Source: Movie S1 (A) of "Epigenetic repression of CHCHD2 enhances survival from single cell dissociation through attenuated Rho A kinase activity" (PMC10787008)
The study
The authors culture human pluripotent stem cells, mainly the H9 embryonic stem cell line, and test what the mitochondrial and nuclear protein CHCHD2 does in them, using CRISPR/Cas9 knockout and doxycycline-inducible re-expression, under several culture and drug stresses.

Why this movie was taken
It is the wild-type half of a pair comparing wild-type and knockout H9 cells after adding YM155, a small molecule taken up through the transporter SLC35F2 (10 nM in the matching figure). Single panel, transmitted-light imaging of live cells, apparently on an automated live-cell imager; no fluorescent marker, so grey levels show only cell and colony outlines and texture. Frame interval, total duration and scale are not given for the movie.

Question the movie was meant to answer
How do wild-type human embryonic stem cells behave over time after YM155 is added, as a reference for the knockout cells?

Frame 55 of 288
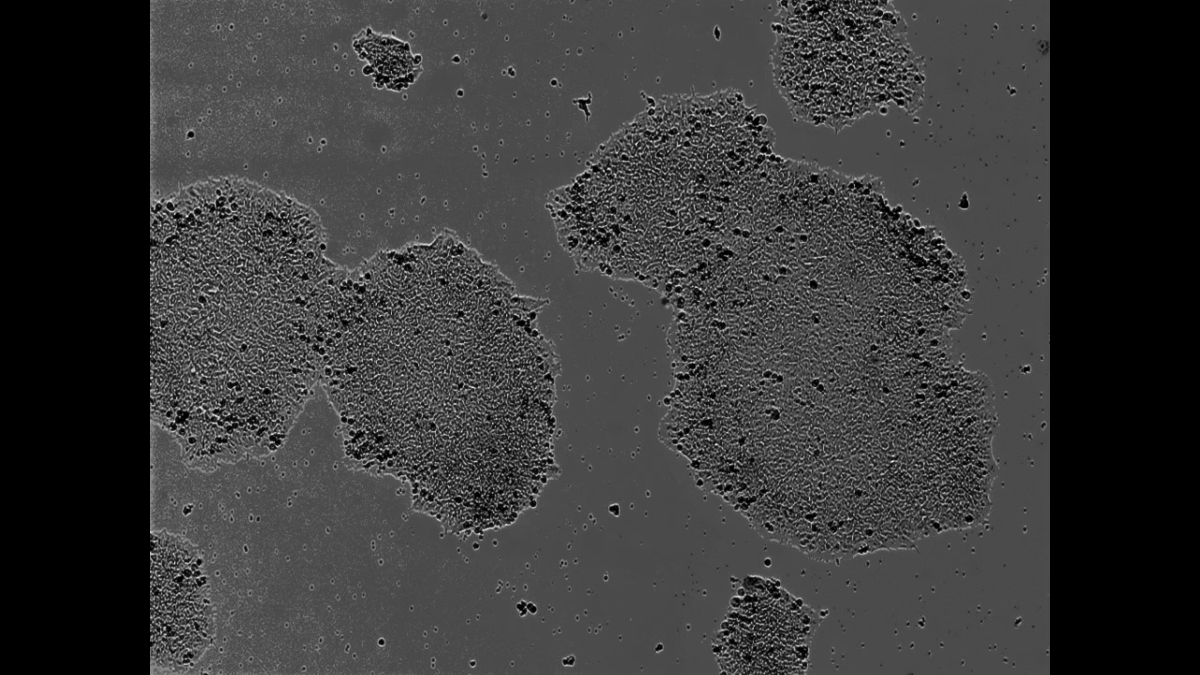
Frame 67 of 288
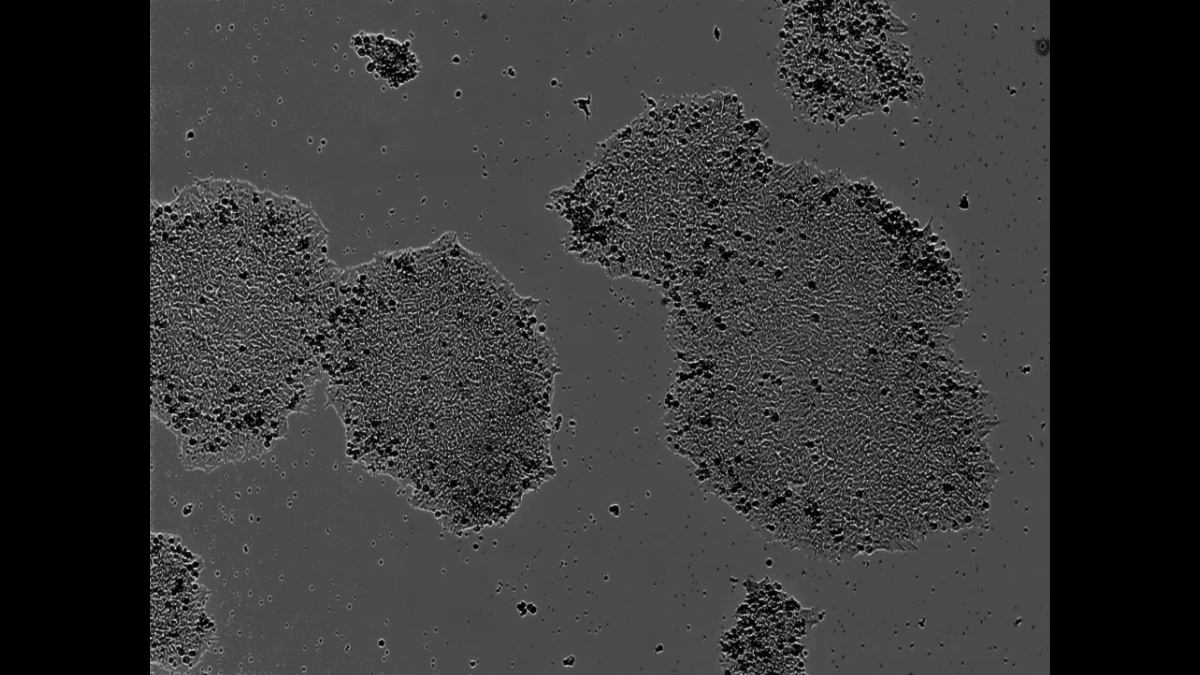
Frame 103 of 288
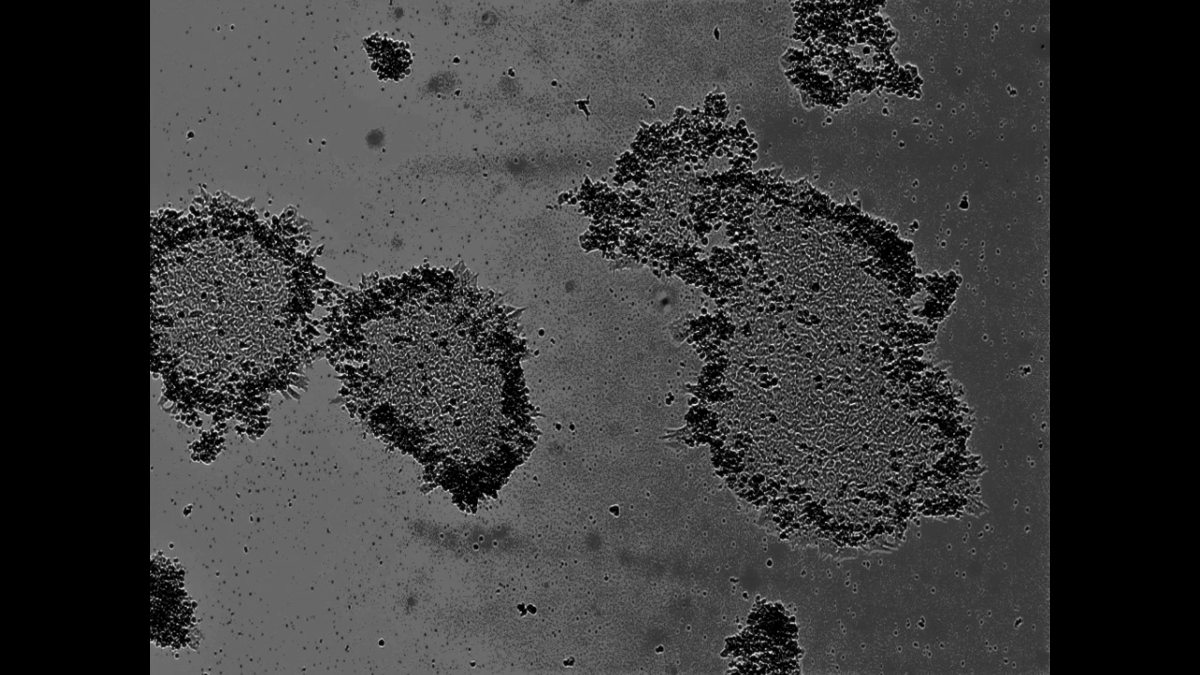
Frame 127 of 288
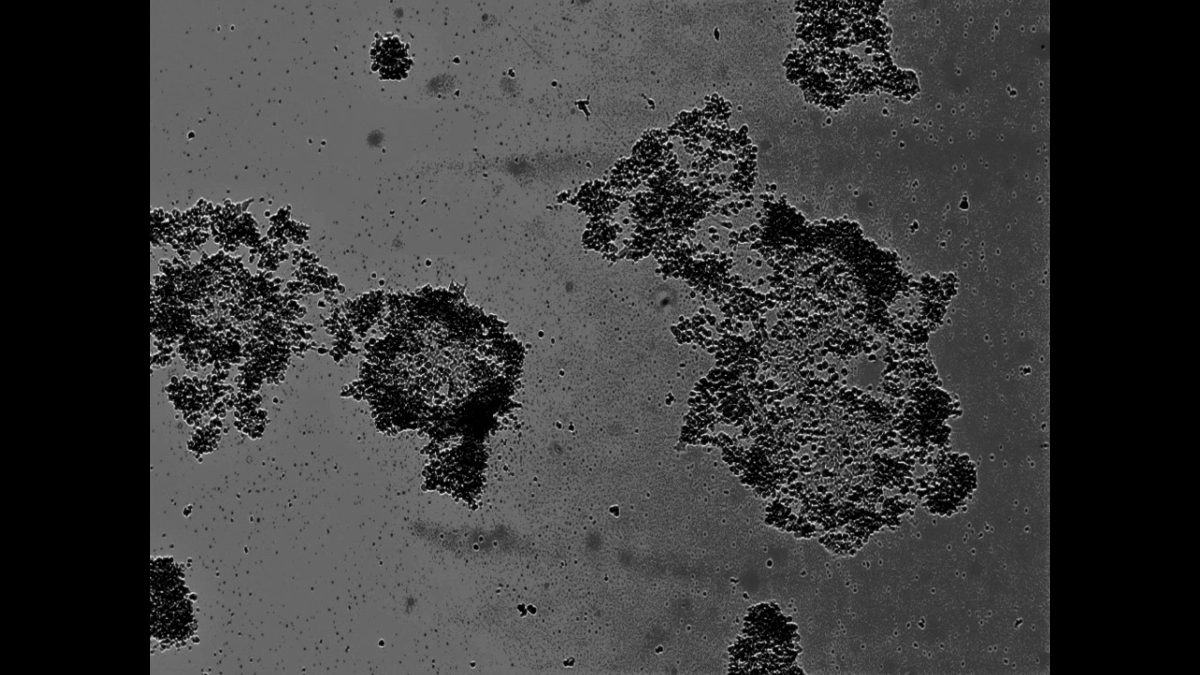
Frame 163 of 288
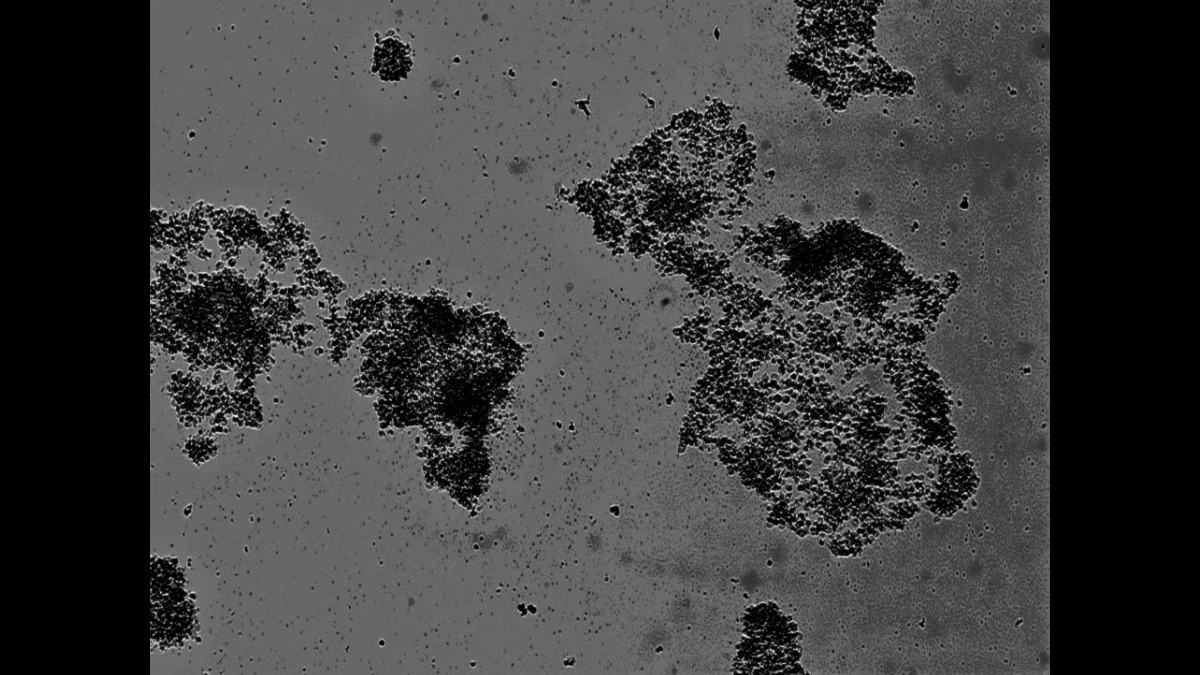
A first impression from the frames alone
Cores seem to fail as whole domains within a short window, after a delay. Seen: cores stay mostly flat to about frame 113. The left core then rounds by about 127, and the large core breaks into rounded cells across much of its width between about 121 and 146, with scattered gaps rather than only a narrow advancing front. The much smaller middle core fails in a similar window. Inference: a second stage timed by an intracellular threshold, such as damage, p53 or loss of a short-lived survival protein, or a sudden mechanical failure, may follow the edge stage. A purely constant-speed inward wave should spare the largest core far longer.

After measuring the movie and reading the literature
Drug-killed stem cell colonies fail from edge inward
In three of three large wild-type human stem cell colonies in one movie with YM155, cells rounded up progressively from the edge to the centre over about ten hours while the still-flat centre shrank; only the widest colony's centre hinted at failing more nearly all at once.

What could not be tested comes first: there is one wild-type movie under YM155, no death marker and no tension measurement, so cause is open. The file holds 48 distinct images; Fig. 4A shows the same field at 0-48 h, so one image is about an hour.

The delay is real in 3 of 3 large colonies. Deep cells stay mostly flat to about hour 19, and the centres reach half-rounding between hours 20 and 24. The large colony also tears at its waist.

Failure as whole domains was seen in 0 of 3. Maps of half-rounding time are concentric, with two centres in the large colony. Time rises with depth in 3 of 3, rank correlation 0.63 to 0.86, and still 0.59 to 0.77 after following the moving sheet.

A constant-speed wave is not the whole story either. The widest core is not the last: it fails 2 to 3.5 hours before the middle one, although its half-width is a quarter larger. Its deep gradient is about half as steep as its rim, but the difference is not significant with spatial blocking or after motion correction. Treating gaps as new edges brings its slope closer to the other colonies without equalling them. In its last two hours, new rounding is as common far from the front as near it. A third detector, based on general texture, gave flat deep timing in left and middle; I discount it, but it points the other way. So a late near-synchronous stage in 1 of 3 colonies remains possible.

The still-attached core contracts in 3 of 3, starting around hours 15-18 and fastest near 20-21, at 4, 13 and 14% per hour. A synthetic 5% shrinkage was recovered. The one knockout colony measured stays within about 2% per hour, and its centre does not fail. I infer, untested, that rounding of the rim releases the core. A clock graded by cell density would look the same.

The paper uses the movie only to show that knockout cells resist the drug. Fig. 4 and Fig. S5 show snapshots, blots and bulk counts, with no spatial order. The nearest opened paper reports contraction of hESC colonies dying in smoke (PMC4743914); another shows edge-first responses in hESC colonies (PMC4585749). What is left as new is a measured inward order under this drug, in one field. Several colonies of different widths, with a caspase reporter and shorter intervals, would decide it.

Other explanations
1. Cell-autonomous clock (damage, p53, loss of a short-lived protein) set later in interior cells. A clock graded by density or position would give the same cones and cannot be told from a spreading front here. As an extra near-synchronous stage in the large core: 0.25. For: common window, widest core not last, late random rounding. Against: 3 of 3 colonies graded; the slope change is not significant and rests on 1 colony.
2. Mechanical failure sets core timing: 0.3, overlaps the best reading. For: contraction peaks at image 20-21 in 3 of 3; gaps at the waist. Against: contraction ramps over about 5 h, and the middle and left cores still contract 6-11 %/h at images 22-24 in some steps, so it is not one sudden event.
3. Fast death trigger wave: under 0.05. Published ferroptotic waves run at 5.5 um/min (abstract), over tenfold faster than roughly 25 um/h here.
4. Artefact: 0.05 for the gradient. Repeated frames and brightness jumps are handled; sheet motion was corrected. Tracking is poor once cells round, and hourly images hide faster events.

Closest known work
Nearest: PMC4743914 (passages opened), time-lapse of hESC colonies dying in cigarette smoke: a second contraction with a sharp area loss at 30 h, and shedding of dead cells. Same: colony contraction during toxic death. Differs: no edge-to-centre timing in the passages read.
PMC4585749 (passages opened): hESC colony edges have more actin, active myosin and traction, and differentiate first in a band of constant width independent of colony size. Same: edge-first response. Differs: differentiation, not death.
PMC6532689 (searched inside) and PMC5392904 (searched inside): YM155 kills hPSCs; no spatial pattern of death found.
PMC11639682 (abstract only): ferroptotic waves, far faster.
PMC10787008: source.
Left as new: the measured inward timing and core contraction under YM155, in one movie.

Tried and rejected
Coarse-contrast detector: deep slopes near zero in left (-0.1) and middle (-2.5 h/100 px), which taken alone would favour domain failure; I discount it because it responds to general texture contrast, which rises across all flat cells before rounding, but it is counter-evidence. Simple bootstrap made the large-core change of slope look clearer (10.9 [5.9,15.8] vs 4.1 [2.0,6.3]); spatial blocking removed significance. The left inner slope has intervals that include zero. Flat-area counts after image 21 count gaps and debris as flat. Knockout core half-times are meaningless, as almost no cells round there. Four small colonies half-round at images 14.5-16.5, before the large cores, but three are cut by the frame, so no radius law was fitted; among the large cores failure time does not follow width.

